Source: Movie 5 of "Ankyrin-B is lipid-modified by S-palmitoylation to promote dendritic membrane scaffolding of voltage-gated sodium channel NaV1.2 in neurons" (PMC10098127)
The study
The authors ask whether ankyrin-B is modified by S-palmitoylation (a fatty acid added to cysteines) and whether this matters for where it goes and what it does in mouse neurons, including its role in axonal cargo transport.

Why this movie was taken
Cultured hippocampal neurons (DIV4) from floxed Ank2 mice were transfected with Cre-2A-BFP to remove endogenous ankyrin-B, wild-type 220-kDa ankyrin-B-GFP as rescue, and Syt1-tdTomato (not shown here). Left: ankyrin-B-GFP (green) in axons. Right: the same field in greyscale with KymoToolBox tracking output drawn as dots: red retrograde, green anterograde, blue stationary. It is a counterpart to a movie of a five-cysteine-to-alanine mutant. Live Airyscan confocal, mid-axon, 37°C; 5 frames/s, played at 10 frames/s; printed clock 0.0 to 29.8 s. Scale not given.

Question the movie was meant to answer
Do ankyrin-B-GFP particles move along the axon, and if so in which direction, how fast and how far?

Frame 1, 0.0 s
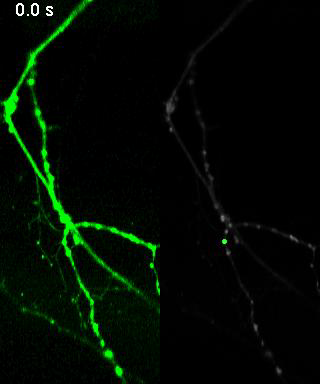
These hippocampal axons depend on motor-driven traffic: kinesins carry cargo along microtubules toward the axon tip, and dynein with dynactin carries it back to the soma. Other work shows that 220-kDa ankyrin-B helps couple dynactin to PI3P-containing organelle membranes, and that losing it impairs axonal transport in both directions. Ankyrin-B also has a less mobile role, binding spectrin and membrane proteins at the cortex. Here wild-type ankyrin-B-GFP is meant to replace the endogenous protein after Cre deletion of Ank2. The experiment asks whether the rescue protein itself travels in particles, as expected if it rides on cargo, giving a baseline for the mutant that lacks five candidate palmitoylation cysteines.

Ankyrin-B-GFP already fills the axons and their branches, and faintly some fine side processes. The less saturated greyscale view separates a continuous pool, probably cortical and soluble protein together, from brighter spots in varicosities and near the main branch point. Those swellings may hold clustered carriers or simply more axoplasm and membrane, so brightness alone does not identify a vesicle. The tracker has classed one particle, just beyond the branch point, as anterograde; its actual travel, speed and distance must come from later frames.

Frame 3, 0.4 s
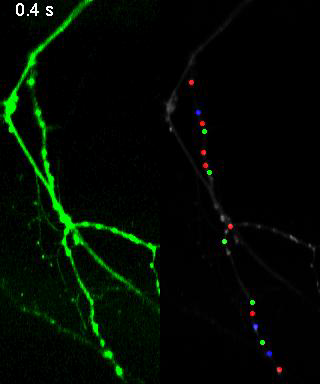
Ankyrin-B-GFP's distribution along these axons barely changes over 0.4 s, which fits a large pool that is held in place or exchanging evenly, with any transport confined to a small moving fraction. The tracker now marks about fifteen particles along one beaded axon path, but these are tracks starting, not new carriers: many sit on varicosities that were already bright at the start.

The only hint of travel is in the thin branch above the junction, where two neighbouring particles near one swelling draw slightly apart, the retrograde one upstream and the anterograde one downstream. If real, this would suit dynein- and kinesin-driven carriers sharing one microtubule bundle, with the soma toward the upper end. The shift is close to localization error, though, and most other marked particles, including the first anterograde one beyond the branch point, have hardly moved. They may be paused, or about to run. Both directional labels and a few stationary ones are present, but speed and run length cannot be judged yet.

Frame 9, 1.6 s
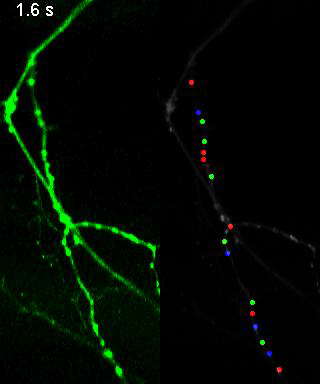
Ankyrin-B-GFP now shows directed movement in both directions within the thin branch above the junction. The separation hinted at earlier continues in the same directions through the interval, which favours real transport over localization error. One anterograde particle advances steadily downstream, at about twice the rate of a second anterograde particle nearer the junction. A retrograde particle moves upstream toward another that stays at a varicosity. Opposite runs in one axon suit kinesin- and dynein-driven carriers, with ankyrin-B probably on their membranes. A bright ankyrin-B-GFP spot follows the fast anterograde path, so this run is more than a tracking result, although the even pace may partly reflect straight track segments.

Another particle higher in this branch creeps upstream, then is reclassified as anterograde. This could be a motor switch, but no downstream run has followed yet.

Most particles beyond the junction stay put despite directional labels, and a newly marked stationary one sits on a varicosity that was already bright. These are probably paused or anchored.

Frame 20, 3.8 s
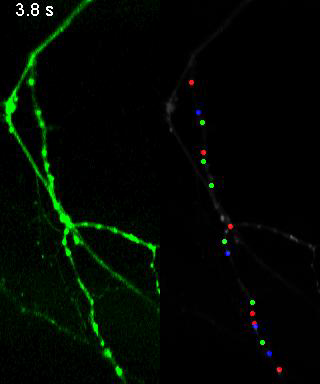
The bright anterograde ankyrin-B-GFP carrier in the thin branch stalls just short of the next varicosity from about 1.6 s, and its signal then divides. One spot settles against the upstream edge of the swelling, and a dimmer one, not marked by the tracker, turns back upstream after about 2.4 s. Only a faint signal follows the tracked path across the swelling at about 2.8 to 3.0 s and onward. Several carriers may have bunched there, or one may have split. The varicosity is therefore not an absolute roadblock, but most of the arriving ankyrin-B does not simply pass it. The second anterograde particle, nearer the junction, still moves at roughly half the tracked rate, perhaps with weaker motor engagement or more drag.

The retrograde particle closes on the same varicosity from the other side until about 2.0 s, then is no longer separately marked and does not emerge upstream. It may have stopped or merged there, or been lost to tracking.

Beyond the junction, most particles remain in place. A new retrograde track begins beside a stationary particle, perhaps a departing carrier, but no clear travel is visible yet.

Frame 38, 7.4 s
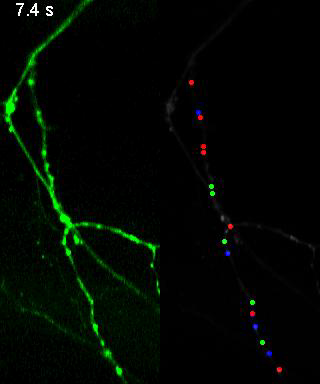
Retrograde transport of ankyrin-B-GFP now appears beyond the junction too: the particle that had just begun there leaves its stationary neighbour at about 4 s and runs upstream. Its separate mark ends at a retrograde-labelled particle just after 5.0 s, but its ankyrin-B-GFP keeps going at a similar pace, passes the anterograde-labelled particle as well, and joins a bright spot just upstream of it by about 7 s. The tracker lost this carrier; it did not stop or fuse where the mark ended. Sustained dynein-driven movement would fit, and the seated particles do not block the track.

In the thin branch above, the suspected motor-switching particle sits still until about 5.0 s, when the dim spot returning from the varicosity seems to reach it, then is relabelled retrograde and moves slowly upstream toward a stationary neighbour. Below it, the faster anterograde track slows as it nears the slower particle, which speeds up slightly after 6.2 s. A new retrograde track starts at the upstream edge of the varicosity, where a spot had settled.

After about 6 s a bright spot in the unmarked side branch also begins to creep away from the junction. Most other particles stay in place.

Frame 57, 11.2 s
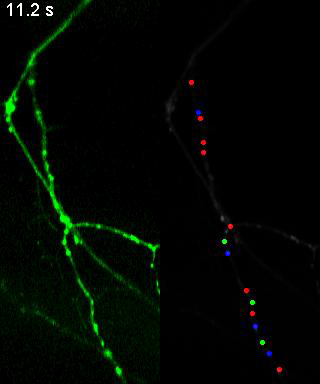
Beyond the junction, the retrograde ankyrin-B-GFP carrier shuttles rather than simply resuming. At about 7.8 s a spot leaves the bright site it had joined and moves anterograde for just over a second. It turns at about 9.2 s near the retrograde-labelled particle and runs upstream again, passing the anterograde-labelled particle by about 9.8 s and slowing after 10 s. The bright spot it had joined is gone after 8 s, so a second cargo may have left with it; with one carrier or two, kinesin and dynein probably take turns here.

In the thin branch, the suspected switching particle creeps downstream until about 10.0 s, then slightly back upstream, as expected for alternating or competing motors on a tethered cargo. A retrograde particle pulls away from the varicosity several times more slowly than the runner.

In the unmarked side branch, the creeping carrier accelerates after 7 s and enters an elongated swelling at about 9.2 s, probably an anterograde run.

The two anterograde particles draw closer, then both tracks end by 10.0 s, short of the junction. They may be lost against the thicker, brighter axon, so arrest cannot be inferred.

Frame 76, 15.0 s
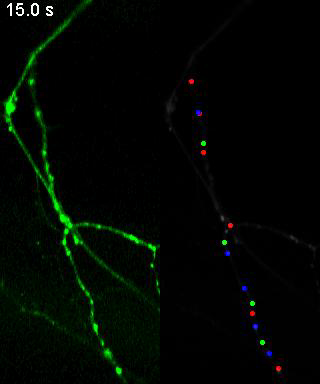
Ankyrin-B-GFP transport is now mostly slow and interrupted, with no long run along the marked axon. Beyond the junction, the retrograde runner decelerates sharply, covers only a short distance after 11.2 s, and is classed stationary from about 13.4 s. A compact ankyrin-B-GFP spot stays with it, so this is a pause rather than lost tracking. It halts on a thin stretch with no prominent swelling, so a varicosity is not needed to stop a carrier; dynein detachment, inactivation or a local tether are possible causes.

In the thin branch, the particle that crept back and forth earlier now moves steadily upstream and nearly overlaps its stationary neighbour at a varicosity. Nearer the junction, the slow retrograde particle inches upstream until about 13 s, then returns downstream to near its starting point. This small reversal suggests a switch in motor balance or a tethered cargo, though it is close to localization error.

The remaining particles and the axonal pool hardly change. Several that carry directional labels have stayed fixed since the start and make only one step, no larger than localization error, at about 15 s, so they are better read as anchored.

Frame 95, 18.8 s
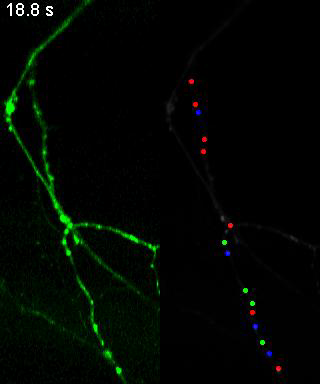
Ankyrin-B-GFP carriers restart after pauses in this interval. In the thin branch, the upstream-moving particle stays almost superimposed on its stationary neighbour at the varicosity until about 17.6 s, then emerges on the far side and continues retrograde. The ankyrin-B-GFP signal stretches upstream from the swelling as the swelling itself begins to dim, supporting a real departure. The carrier was probably held there for about two seconds before dynein-driven movement resumed.

Nearer the junction, the particle that had returned downstream reverses again and moves upstream, faster after 17.6 s, which strengthens the case for its earlier reversal. In the unmarked side branch, a spot leaves the elongated swelling after about 15.4 s and moves back toward the junction.

Beyond the junction, the stalled runner takes a small retrograde step around 16 to 17 s, then moves slowly anterograde past its stopping point. A faint second spot arrives from the junction side at about 14.6 to 16.4 s, so two carriers could have crossed here. If it is one carrier, it probably holds both motor types. Opposite movements beside fixed particles argue against sample drift.

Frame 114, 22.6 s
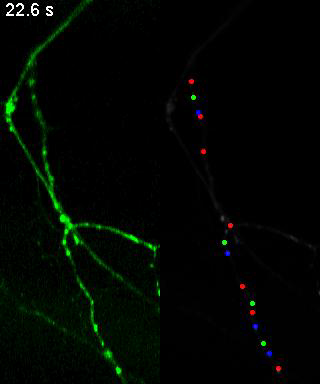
Ankyrin-B-GFP carriers move mainly retrograde in this interval, broken by pauses and one full reversal. In the thin branch, the particle that had inched back and forth nearer the junction now makes a sustained upstream run. It roughly doubles its pace after about 20.8 s and by 22.6 s nearly overlaps the stationary particle at the next varicosity. More dynein engaging, or release from a tether, could explain the acceleration. The carrier that left that swelling earlier stops again by about 20.0 s. A distinct ankyrin-B-GFP spot now sits at its new position, supporting net displacement, but its new anterograde label is not yet matched by travel.

Beyond the junction, the former runner creeps anterograde until about 20.0 s, waits more than a second, then returns upstream past its position at 18.8 s. This clear reversal strengthens the idea that kinesin and dynein share one cargo and alternate after a pause. Most other particles stay fixed.

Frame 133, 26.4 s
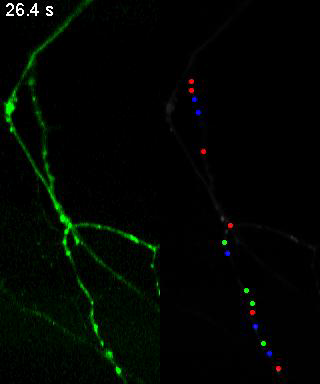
The ankyrin-B-GFP carrier in the thin branch keeps running retrograde past two obstacles. It overlaps the stationary particle at the varicosity at about 23.2 s and emerges upstream by 23.8 s. It is fastest between 24.4 and 25.2 s, as it overtakes the carrier that had stopped there, then slows by 26.4 s. This time the varicosity delays it little, so the earlier hold there was probably a chance pause or brief tether. The overtaken carrier slips slightly downstream and is now classed stationary. The two tracks could have swapped identity when they overlapped, and the moving spot is hard to see against the axonal pool.

Beyond the junction, the former runner moves upstream until about 23.2 s, then reverses and advances slowly downstream past its 22.6 s position. This second retrograde-to-anterograde switch supports opposing motors alternating on one cargo: back-and-forth movement with little net delivery. The other marked particles stay in place.

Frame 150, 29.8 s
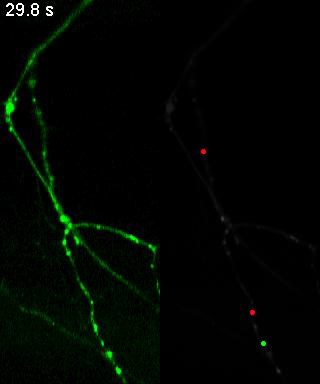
The former retrograde runner beyond the junction reverses again. It creeps downstream until about 27.6 to 28.0 s, turns near its anterograde-labelled neighbour, and by 29.2 s has moved back upstream past where it was at 26.4 s. Repeated switching fits kinesin and dynein alternating on one tethered or weakly driven ankyrin-B-GFP carrier, with little net delivery; purified dynein and kinesin on vesicles can produce such reversals without regulators (PMC10662051).

In the thin branch, the retrograde carrier slows, closes on the uppermost marked particle, and loses its separate mark by 27.6 s. Its ankyrin-B-GFP remains at the downstream edge of that swelling, so it has probably halted there; docking and fusion remain indistinguishable.

Most tracks end by 29.8 s, but ankyrin-B-GFP spots remain at many of those sites, so the carriers have not left or disassembled. Over the recording, a minority of particles travel both ways in interrupted runs amid a large, mostly fixed pool. Many directional labels never matched clear travel, and without a scale, absolute speeds and distances stay unknown. Comparison with the mutant is needed to test whether the palmitoylation-site cysteines matter.

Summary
Hippocampal axons move membrane cargo along microtubules, with kinesins driving it outward and dynein–dynactin returning it to the soma. Other work shows that 220-kDa ankyrin-B couples dynactin to PI3P-containing organelles and supports axonal organelle transport (PMC5089861, PMC8610419). Here ankyrin-B-GFP forms a large, mostly fixed pool along axons and varicosities, with a small moving fraction. The field is the one in Movie 3, the Syt1-tdTomato view of wild-type rescue, so this is the wild-type protein.

In the thin branch, two carriers advance anterograde until their tracks end by 10.0 s. At the first varicosity the faster, brighter signal stalls from about 1.6 s and only a faint part continues. Beyond the junction, a retrograde run from about 4 s reaches a bright spot at 7 s. A carrier leaves it anterograde at 7.8 s, turns at 9.2 s, runs retrograde, pauses by 13.4 s and then alternates direction until 29.2 s. In the thin branch, one carrier waits at the next varicosity upstream and leaves after about 17.6 s. Another speeds up after 20.8 s, passes that second varicosity by 23.8 s and halts at the uppermost swelling by about 27.5 s. In the untracked side branch, a carrier moves outward until 9.2 s and one returns after 15.4 s. Brief runs, pauses and reversals probably reflect changing motor engagement and local tethering. The axonal signal falls by about 60%, fastest in the first 10 s and probably through bleaching, but the pattern persists.

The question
Largely yes for movement and direction. Some ankyrin-B-GFP particles move both ways: anterograde runs at about 0.4–10 s, and retrograde runs at about 4–7, 9.2–11.2 and 17.6–27 s. The longest retrograde run covers over a third of the thin branch between about 17.6 and 27 s. Most tracked runs are also visible in the ankyrin-B-GFP signal, and many coincide with Syt1-tdTomato in Movie 3. This suggests that ankyrin-B rides Syt1-bearing carriers, although spectral bleed-through is not excluded. Some faint ankyrin-B spots lack a Syt1 counterpart. The tracker also misses events: the later part of the 4–7 s run, the 8–9 s reversal and the whole side branch. Without a scale neither µm/s nor µm can be given. Several immobile particles earned directional labels from one step no larger than localization error, and some have the opposite label in Movie 3, so label counts overstate the mobile fraction. The mutant movie (Movie 6) also contains moving and reversing particles; one axon each cannot show whether palmitoylation changes their number, speed or run length.

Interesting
1. A compact ankyrin-B-GFP spot leaves a thin-branch varicosity at about 18 s, stops farther upstream by 20 s and stays until 29.8 s, while the varicosity loses about a quarter of its relative brightness within about 1.5 s. A carrier probably took ankyrin-B out of the swelling and stopped at a local tether. Confidence is good for the movement, low for the tether. Photoconvertible ankyrin-B with endosome, mitochondrial and actin markers would test this.

2. The carrier beyond the junction repeatedly reverses between about 8 and 29 s with little net delivery. This may be opposing motors alternating, elastic recoil on a tether, or, at about 17 s, a second carrier crossing. Confidence is good that most reversals are real, because Syt1 follows them, and low on mechanism. Imaging motors alongside it, acute dynein or kinesin inhibition, and a dynactin-binding mutant could separate these.

3. Two varicosities handle carriers differently. The first divides an anterograde signal at about 2–3 s. The next one upstream holds one retrograde carrier for about two seconds before 17.6 s but lets another pass at about 23.5 s. Stopping may depend on the cargo or on chance contact rather than on a fixed barrier. Confidence is low, with three encounters. Many passages, scored with presynaptic and microtubule markers, would test it.

